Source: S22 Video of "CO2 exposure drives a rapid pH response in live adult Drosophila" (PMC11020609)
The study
The authors image a genetically encoded pH sensor through the ventral abdominal cuticle of living, intact adult female Drosophila, give a one-minute pulse of 100% CO2, and compare control flies with flies lacking the Imaginal disc growth factors (Idgfs, chitinase-like proteins).

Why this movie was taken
It is one of 11 Idgf-null recordings used for measurement. The fly is glued to a glass-bottom dish with a CO2 inlet and slightly flattened. It expresses tpHusion ubiquitously, tethered to the plasma membrane: superecliptic pHluorin (green, brighter at higher pH) and FusionRed (magenta, relatively insensitive to pH). Single merged confocal view of an egg chamber; the yellow outline marks the main-body follicle cells where each channel was measured. Muscle movements can shift the egg chamber. CO2 is turned on at 1 min and off at 2 min by the printed clock, which runs from 0 to 10 min; one frame every 15 s. Scale bar 50 µm.

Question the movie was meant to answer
Does intracellular pH in the follicle cells change around the CO2 pulse, and if so, how and over what time?

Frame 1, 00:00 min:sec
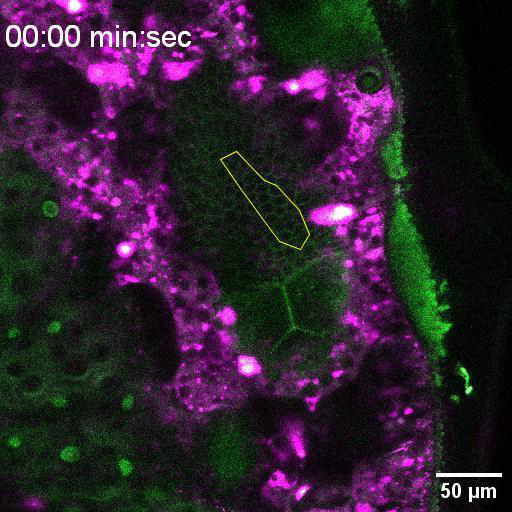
An ovarian egg chamber lies inside an intact, living fly: a sheet of follicle cells wraps the germline, in which large nurse cells supply the growing oocyte. The outlined main-body follicle cells form a fine, faint honeycomb of pHluorin-marked membranes. Beyond them, long pHluorin-bright borders meet at junctions between much larger cells, probably nurse cells. The surrounding tissue, probably fat body, is full of FusionRed-rich granules; these may be lysosomes, where acid quenches pHluorin and FusionRed persists.

Follicle cells normally hold their cytosolic pH near neutral by buffering and by moving acid and bicarbonate across their membranes. Adult flies take in gas through tracheae, so CO2 should reach the ovary quickly, diffuse into cells and hydrate to protons and bicarbonate, a reaction carbonic anhydrase speeds up. The pulse therefore tests how far these cells acidify and how well they restore pH. Idgfs are secreted proteins, so it also asks whether cells lacking them handle that load differently.

The fly is now at rest, one minute before CO2. Follicle pHluorin is dim but detectable, with little FusionRed in the outline. That sets this animal's baseline, not an absolute pH, and leaves limited room to see a fall.

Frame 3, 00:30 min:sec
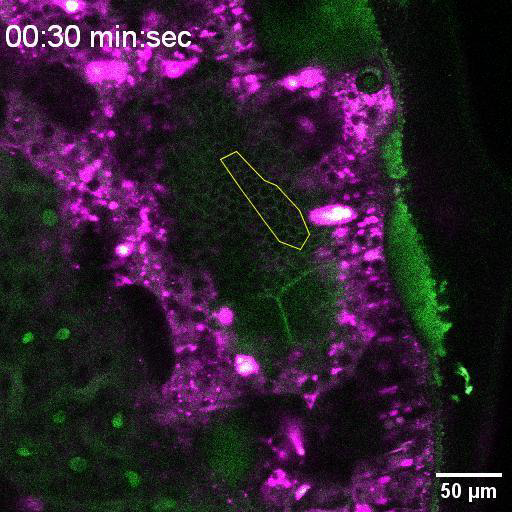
The follicle cells are still at their resting pH, since CO2 has not yet arrived and their faint pHluorin honeycomb shows no clear brightening or fading. Its cell outlines read slightly more crisply, probably because the sheet has moved into better focus.

The abdomen itself is active. The germline borders slide by roughly 10 µm and one of their junctions drops out of view. The neighbouring organ with pHluorin-bright oval bodies slides in much the same direction, its parts moving by unequal amounts, and the fat body between them is dragged a few micrometres and deforms. Tissue against the cuticle barely moves, so the viscera are moving inside a held body wall. Contraction of ovarian sheath or gut muscle in this unanaesthetised fly would explain that, though which muscle is pulling cannot be seen.

This matters for the pH reading: the dimming of the germline borders accompanies a change in optical section, so it is not evidence of acidification. A real CO2 response should instead appear in many cells together, with FusionRed largely unchanged.

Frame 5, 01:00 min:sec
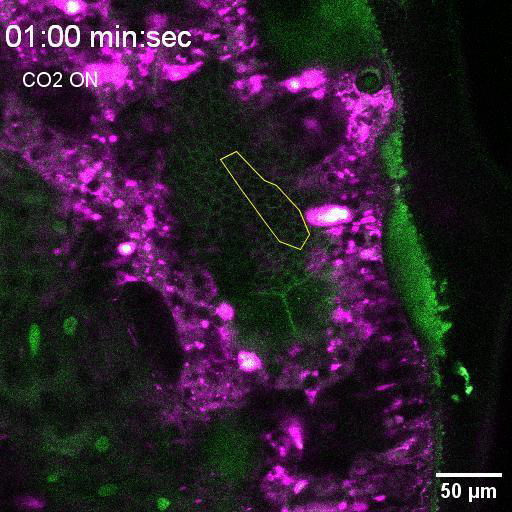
The follicle cells reach the start of the CO2 pulse with their pH balance not visibly disturbed. Their membrane pHluorin remains a faint honeycomb, and its slight softening in this frame is no larger than the variation seen before the gas and comes with tissue movement. This frame marks the moment of switch-on, so little CO2 can have arrived: it must fill the dish, enter through the spiracles, diffuse along the tracheae and cross to the ovary before hydrating inside cells.

The viscera are still moving. The neighbouring organ pushes several more micrometres toward the egg chamber, different oval bodies come into the optical section, and the fat body between is displaced. The germline junction shifts slightly but keeps its three borders, so the chamber is being carried along rather than reorganised.

In adult flies, CO2 anaesthesia stops movement within seconds, so this motion may quieten, and probably not at exactly the same time as any pH change.

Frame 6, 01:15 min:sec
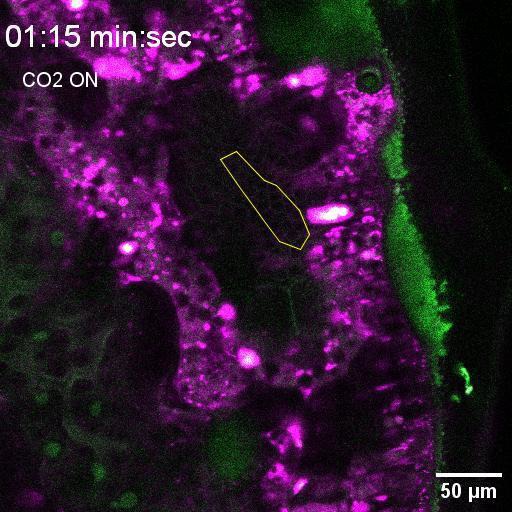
The follicle cells are acidifying: within 15 seconds of CO2 switch-on, their pHluorin signal has dropped by about half across the outline and the surrounding sheet, and the honeycomb is barely legible. CO2 has probably spread through the tachaea-fed tissues, crossed the membranes and hydrated faster than buffering and acid extrusion could compensate, leaving protons that quench pHluorin.

The germline argues against a simple focus shift. One long border between the large cells stays recognisable, displaced only a few micrometres, yet it and the surrounding haze have lost about half their pHluorin too. FusionRed in the follicle sheet and the fat body changes by only a few percent, and so does the cuticle's green-channel signal, probably largely autofluorescence, so weaker illumination is unlikely. The acid load therefore seems shared by follicle and germline cells.

The neighbouring organ has shifted again and shows different structures, so its dimmer oval bodies are weaker evidence, and movement had not stopped before this interval began. Follicle pHluorin is still above the level of sensor-poor spaces, so the fall need not be complete.

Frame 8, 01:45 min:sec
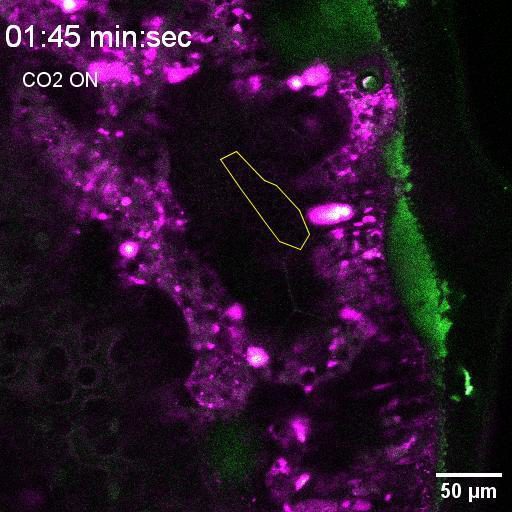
The cells remain acid-loaded 45 seconds into the pulse, with no sign of recovery. Follicle pHluorin fell further by 01:30 and has almost levelled at a floor close to that of sensor-poor tissue, so any slight rebound there would be hidden. The germline extends the evidence: its three-border junction is back in the optical section and stays there for the last 15 seconds, yet its membranes are far fainter than before CO2, with the pHluorin excess over FusionRed lost. FusionRed and the cuticle signal have dimmed as well, by roughly a tenth, so focus or light loss contributes a little, but far too little to explain the pHluorin drop.

With CO2 still flowing, protons are probably being generated about as fast as buffering and acid extrusion remove them, though this need not be a true steady state.

The neighbouring organ also loses pHluorin, but its section keeps changing. The germline junction jumps about 17 µm toward the patch by 01:30 and then holds there, while the fat body lobe still creeps by about 7 µm over the interval. The viscera are therefore not yet still, but the chamber has taken up a new position, perhaps because muscle that was holding it has changed its tone. Isolated ovaries contract on their own rhythm [PMC1526757], so loss of motor input alone need not stop them.

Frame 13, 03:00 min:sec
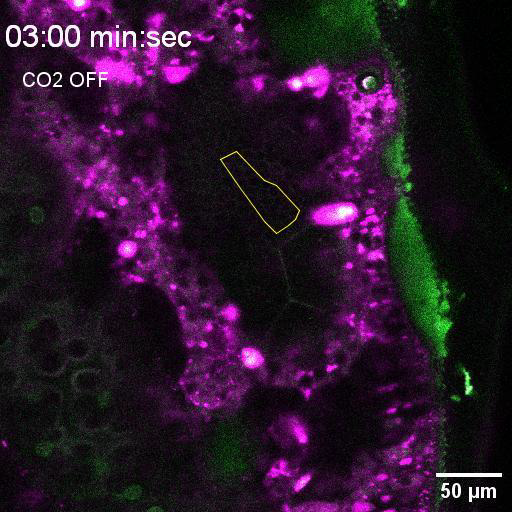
The cells are beginning to recover from the acid load, but much more slowly than they acquired it. CO2 stopped at 02:00, yet pHluorin stays at its floor through 02:15. It then rises from about 02:30 in follicle sheet and germline together: by 03:00 the follicle signal is up by about half from the floor, though no clear honeycomb shows by eye, and the germline's three-border junction is clearer but well below its pre-pulse brightness. FusionRed and the cuticle signal, which had sunk by about a sixth, regain less than a tenth over the same time, so most of the pHluorin rise is pH rather than light or focus.

As CO2 leaves, bicarbonate and protons should recombine and lift pH, with acid extrusion probably helping. The lag may reflect CO2 lingering in dish, tracheae and haemolymph, so it cannot be assigned to slow transport or to Idgf loss without controls.

The viscera meanwhile fall almost still: between 02:00 and 02:15 chamber, fat body and neighbouring organ barely move, before the fat body lobe drifts smoothly back by several micrometres. CO2, or the acid it generates, has therefore probably quietened visceral muscle, later than it acidified the cells. The measured patch has been redrawn smaller as germline moves into its edge.

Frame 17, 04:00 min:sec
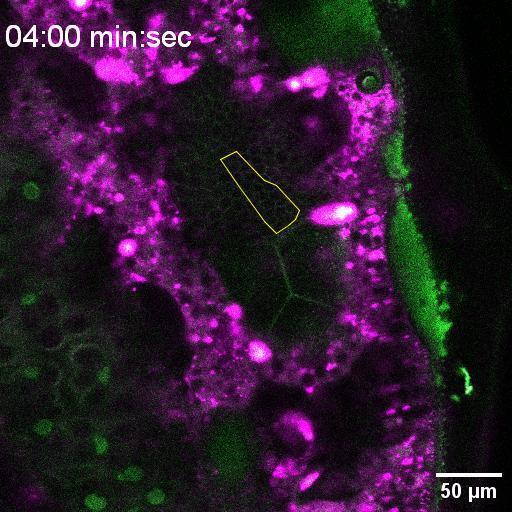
The follicle cells are now visibly recovering. Their pHluorin has climbed steadily in every interval since 03:00; the honeycomb can be made out as a faint mesh around 03:30 and is clearer across the sheet around the outline by 04:00. About half of the lost pHluorin-to-FusionRed ratio is back by 03:45, and slightly more by 04:00, two minutes after CO2 stopped. Inside the measured patch the mesh is still hard to see, although its signal has risen with the rest.

The germline recovers in parallel: its membranes brighten gradually, and the third border of the junction stands out from about 03:45. Oval bodies in the neighbouring organ brighten too. FusionRed granules gain only about 5%.

A focus change is an unlikely cause, because from 03:00 to 03:45 the viscera are nearly motionless, the fat body and chamber moving about a micrometre or less per interval, while pHluorin rises throughout. This is the cleanest stretch of the recovery. Visceral movement returns at 04:00 with a shift of several micrometres, so muscle stays quiet well after the gas stops and resumes while cells are still acidic.

Such a shared, gradual rise fits CO2 washing out of haemolymph and cells, which consumes protons as bicarbonate converts back to CO2. Acid extrusion probably adds to this, but the movie cannot separate the two.

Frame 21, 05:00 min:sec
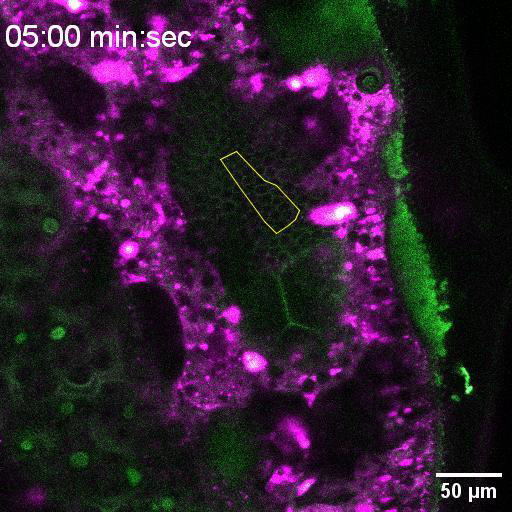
The follicle cells keep climbing back from the acid load, and recovery can now be read inside the measured patch. Their pHluorin honeycomb is somewhat clearer around the outline by 04:30, and by 05:00, three minutes after CO2 stopped, a faint mesh also shows within it. Follicle pHluorin has gained about a third since 04:00 and FusionRed only about a tenth or less; roughly four fifths of the lost ratio is restored, so the cells are still short of baseline.

The germline supports a real pH rise. Its borders change from a nearly balanced mix of the two signals at 04:00 to a clear pHluorin excess by 04:45. That excess was what the pulse removed. CO2 washout and acid extrusion probably both contribute.

Between 04:30 and 05:00 the germline junction slides 20 to 25 µm away from the patch, its side borders fade, and follicle mesh spreads over part of the germline, though the fat body moves far less. The chamber had held almost the same place since the end of the pulse and is now moving back toward where it lay before CO2, as expected if visceral muscle is regaining tone, though the muscle is not seen. Part of the late gain in follicle clarity may therefore be focus.

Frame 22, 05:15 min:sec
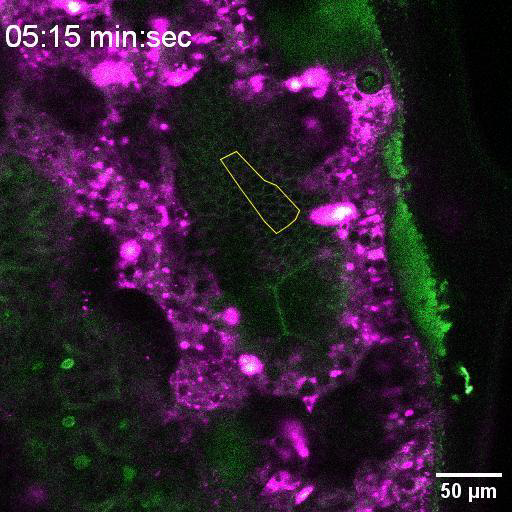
The follicle cells hold the recovery they have made, with no further pH rise that can be read by eye. Their faint pHluorin mesh persists inside the patch and on toward the germline, about as clear as 15 seconds ago. The germline's long border keeps its pHluorin excess, so there is no sign of renewed acidification. Washout and acid extrusion may still be raising pH, but too slowly to show over one interval.

The main change is mechanical. The neighbouring organ deforms unevenly: its far oval bodies stay almost in place, while those nearer the fat body move or leave the section, and the fat body's edge is reshaped. That pattern suggests local contraction of visceral muscle, which remains unseen, rather than the whole fly drifting. The germline border moves about 10 µm farther from the patch, which puts it back close to where it lay at the start of the recording. Its lower junction's side branches fade while a branch at the other end shows more clearly, so the chamber has probably tilted again; those local gains and losses are not pH changes.

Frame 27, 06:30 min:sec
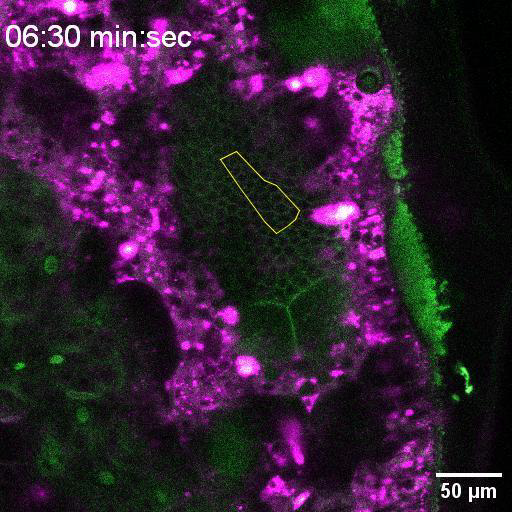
The follicle cells have gone on recovering and have now regained the pH signal they had before the pulse. Their pHluorin rises a little in each interval, about a seventh in all since 05:15, while FusionRed stays level; the ratio of the two passes its pre-pulse mean at about 05:45 and by 06:30 lies just above it. The honeycomb stays legible throughout, faintly inside the patch and more clearly toward the germline. Restoring the ratio has thus taken nearly four minutes from the end of CO2, probably through washout and then acid extrusion, though neither process is seen directly.

The germline slides about 15 µm farther from the patch in uneven steps. A side border at its upper junction fades in from 05:30 to 05:45 and is distinct by 06:30, with a clear pHluorin excess along all three borders there. The lower junction's side branches come and go and are lost by 06:30. Borders are thus gained at one end and lost at the other, which is a change of optical section or tilt, not pH.

The neighbouring organ keeps moving, with oval bodies entering and leaving the section and one appearing beside the fat body from about 06:00. Visceral muscle is probably contracting again.

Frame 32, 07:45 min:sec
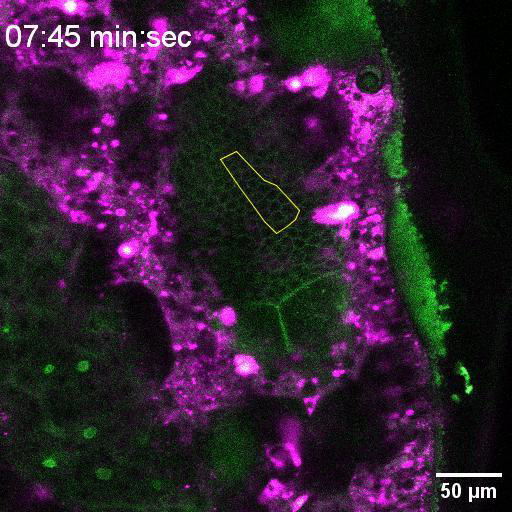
The follicle cells have reached a plateau: nearly six minutes after CO2 stopped, their pHluorin mesh stays faint inside the patch and clearer toward the germline, and its signal now changes by only a few percent between intervals. The rise that was still clear up to 06:30 has therefore levelled off. The pHluorin-to-FusionRed ratio sits at or slightly above its pre-pulse level, so acid production and removal are probably close to balance again; whether the small excess is real pH or a different section cannot be told.

The germline keeps a clear pHluorin excess while it is moved. Its junction moves more than 10 µm toward the patch by 06:45, stays there until about 07:15 with one side border shortened, and is nearly back by 07:30, with that border restored. That reversibility marks a mechanical excursion rather than an acid dip.

The neighbouring organ also returns close to its 06:30 arrangement at 07:30, then shifts again by 07:45 while the germline barely follows. Repeated contraction and relaxation of visceral muscle fits, perhaps from more than one muscle, but 15-second sampling cannot give a rhythm.

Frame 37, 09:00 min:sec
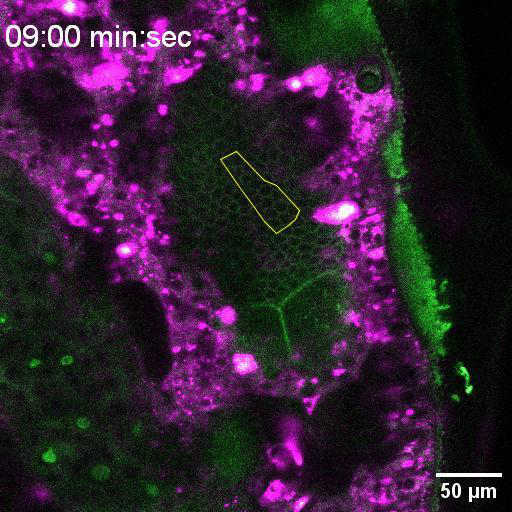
The follicle cells hold their recovered pH through seven minutes after CO2 stopped, with no second acid phase and no further rise. Their pHluorin honeycomb stays faint inside the patch and clearer toward the germline in every interval, and FusionRed granules are steady. This fits acid production and removal in balance, whichever transporters maintain it. The displayed ratio stays at the upper edge of its pre-pulse range, so the cells are at least back to where they began; turning that into a pH needs a calibration.

The germline supports the plateau: its borders keep their pHluorin excess through another mechanical excursion. By 08:15 the junction has moved roughly 15 µm toward the patch, bringing branches at its lower end into the section; it then returns stepwise by 09:00. At 08:15 and 08:30 the neighbouring organ also brings a pHluorin-rimmed oval body beside the fat body, which then largely leaves the section. The shared timing suggests one visceral contraction and relaxation moved both, though the muscle remains unseen.

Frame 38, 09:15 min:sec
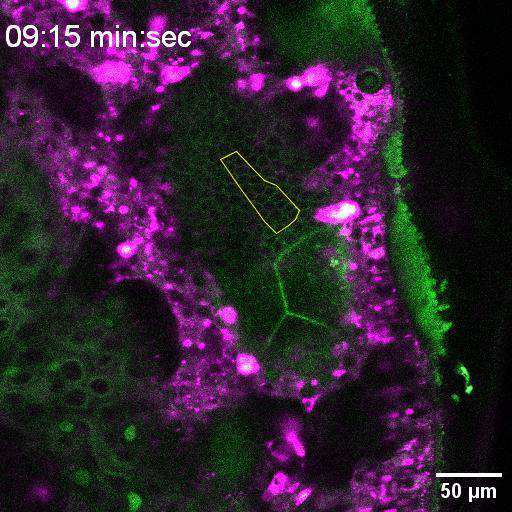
The follicle cells keep their recovered pH while the viscera make one of their largest movements. Their pHluorin mesh stays faint inside the patch, with no coherent rise or fall. Less mesh shows beyond the patch because germline now occupies that part of the section, not because those cells have acidified.

The germline's upper junction jumps about 35 µm toward the patch in 15 seconds, bringing a second junction with two side branches into view below. All these borders keep a clear pHluorin excess. The jump roughly cancels the slides away from the patch described since 04:45, so the chamber may be back near its earlier position.

The neighbouring organ now shows a pHluorin haze around rounded dark spaces, perhaps nuclei or vacuoles that lack the membrane-tethered sensor, and the adjoining fat body is reshaped. Tissue against the cuticle hardly moves, so a strong visceral contraction or relaxation is likelier than whole-body drift. The haze is therefore probably new tissue in section, not a pH rise.

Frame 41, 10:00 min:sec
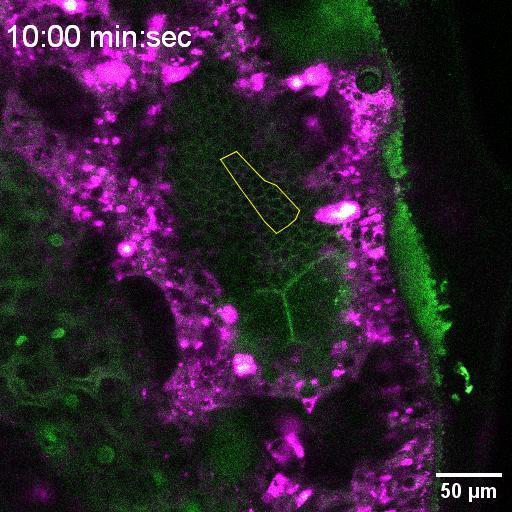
The follicle cells finish the recording at their recovered pH, eight minutes after CO2 stopped. Their pHluorin mesh stays faint inside the patch, and from 09:30 it again spans the gap to the germline. That return supports the view that its loss at 09:15 was a change of section, not acidification.

Visceral movement has undone much of the last jump: the germline's upper junction slides about 20 µm away from the patch, mostly by 09:30, so the chamber's return toward its earlier position was only transient. The lower side branches fade stepwise, while a side branch at the upper junction becomes clearer by 10:00, which fits tilt; the borders keep a pHluorin excess. The neighbouring organ's dark spaces and oval bodies also rearrange, probably under continuing visceral contraction.

These Idgf-null cells therefore lost half their pHluorin signal within 15 seconds of CO2, reached a floor by about 45 seconds, and took nearly four minutes from the end of the pulse to regain the starting ratio, where they have stayed. Restoring pH thus does not absolutely require Idgfs. Whether its speed is altered needs the control recordings.

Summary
A sheet of follicle cells encloses the germline of an egg chamber inside a living Idgf-null fly. These cells hold their pH by buffering and moving acid and bicarbonate across their membranes. CO2, probably delivered by tracheae and haemolymph, hydrates inside cells and releases protons.

From 00:00 to 01:00 the follicle pHluorin honeycomb was faint but legible. By 01:15, 15 seconds after switch-on, its signal had halved, and germline membranes dimmed equally while FusionRed barely changed. Both cell types had therefore acidified. The signal fell further to a floor at about 01:45 and stayed there to 02:15. FusionRed and cuticle also dimmed by about a sixth, far less than pHluorin.

Recovery was slower. Follicle and germline pHluorin both began rising about 02:30, 30 seconds after CO2 stopped. Half of the lost ratio was back by 03:45, four fifths by 05:00 and all of it by about 05:45; it then levelled off at or slightly above its starting value to 10:00. CO2 washout and acid extrusion probably both contributed.

The viscera, mobile before the pulse, shifted during it, were almost still at 02:00 to 02:15 and again from 03:00 to 03:45, then moved repeatedly from 04:00. Some late changes were therefore optical section rather than pH.

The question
Yes: follicle cell pH falls within 15 seconds of CO2, bottoms out by about 45 seconds, and recovers over nearly four minutes after the gas stops. Direction and timing are clear by comparing 00:00, 01:15, 01:45, 03:45 and 05:45: the honeycomb is present, halved, lost, half restored, then restored, without matching FusionRed changes. The germline, brighter, shows the same sequence.

The movie cannot give the size of the fall in pH units, because follicle pHluorin nears background and there is no calibration, and motion limits how exactly the end point can be read. Two control recordings show the same fast fall and slow recovery, regaining their starting ratio at roughly 06:30 and 08:15, so this fly shows no obvious slowing. So few flies cannot show what Idgfs contribute; that needs the full set.

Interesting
1. Germline membranes lose and regain pHluorin alongside the follicle cells. CO2 may simply reach both, or gap junctions, which link them (PMC2631599), may share the acid load; acidic pH can inhibit that coupling, which would favour separate responses. The parallel change is fairly certain, its cause unknown. Test: measure both ratios at faster sampling, with innexins knocked down in one cell type.

2. Half the signal goes in under 15 seconds, but recovery starts late and lasts minutes. Lingering CO2 or slow acid extrusion could explain this. The asymmetry is clear, the cause a guess. Test: record CO2 in the dish, use an extracellular pH sensor, and knock down bicarbonate transporters or Na+/H+ exchangers in follicle cells.

3. Visceral movement dies away only late in the pulse, stays low after it, and returns while pH is still recovering. Other recordings of the set, controls included, also quieten late in the pulse. Ovarian muscle contracts without nerves (PMC1526757), so acid or CO2 may act on the muscle itself. The quiet phase is clear; muscle as the source of movement is probable. Test: image calcium in gut and ovarian muscle through the pulse, with motor neurons silenced.

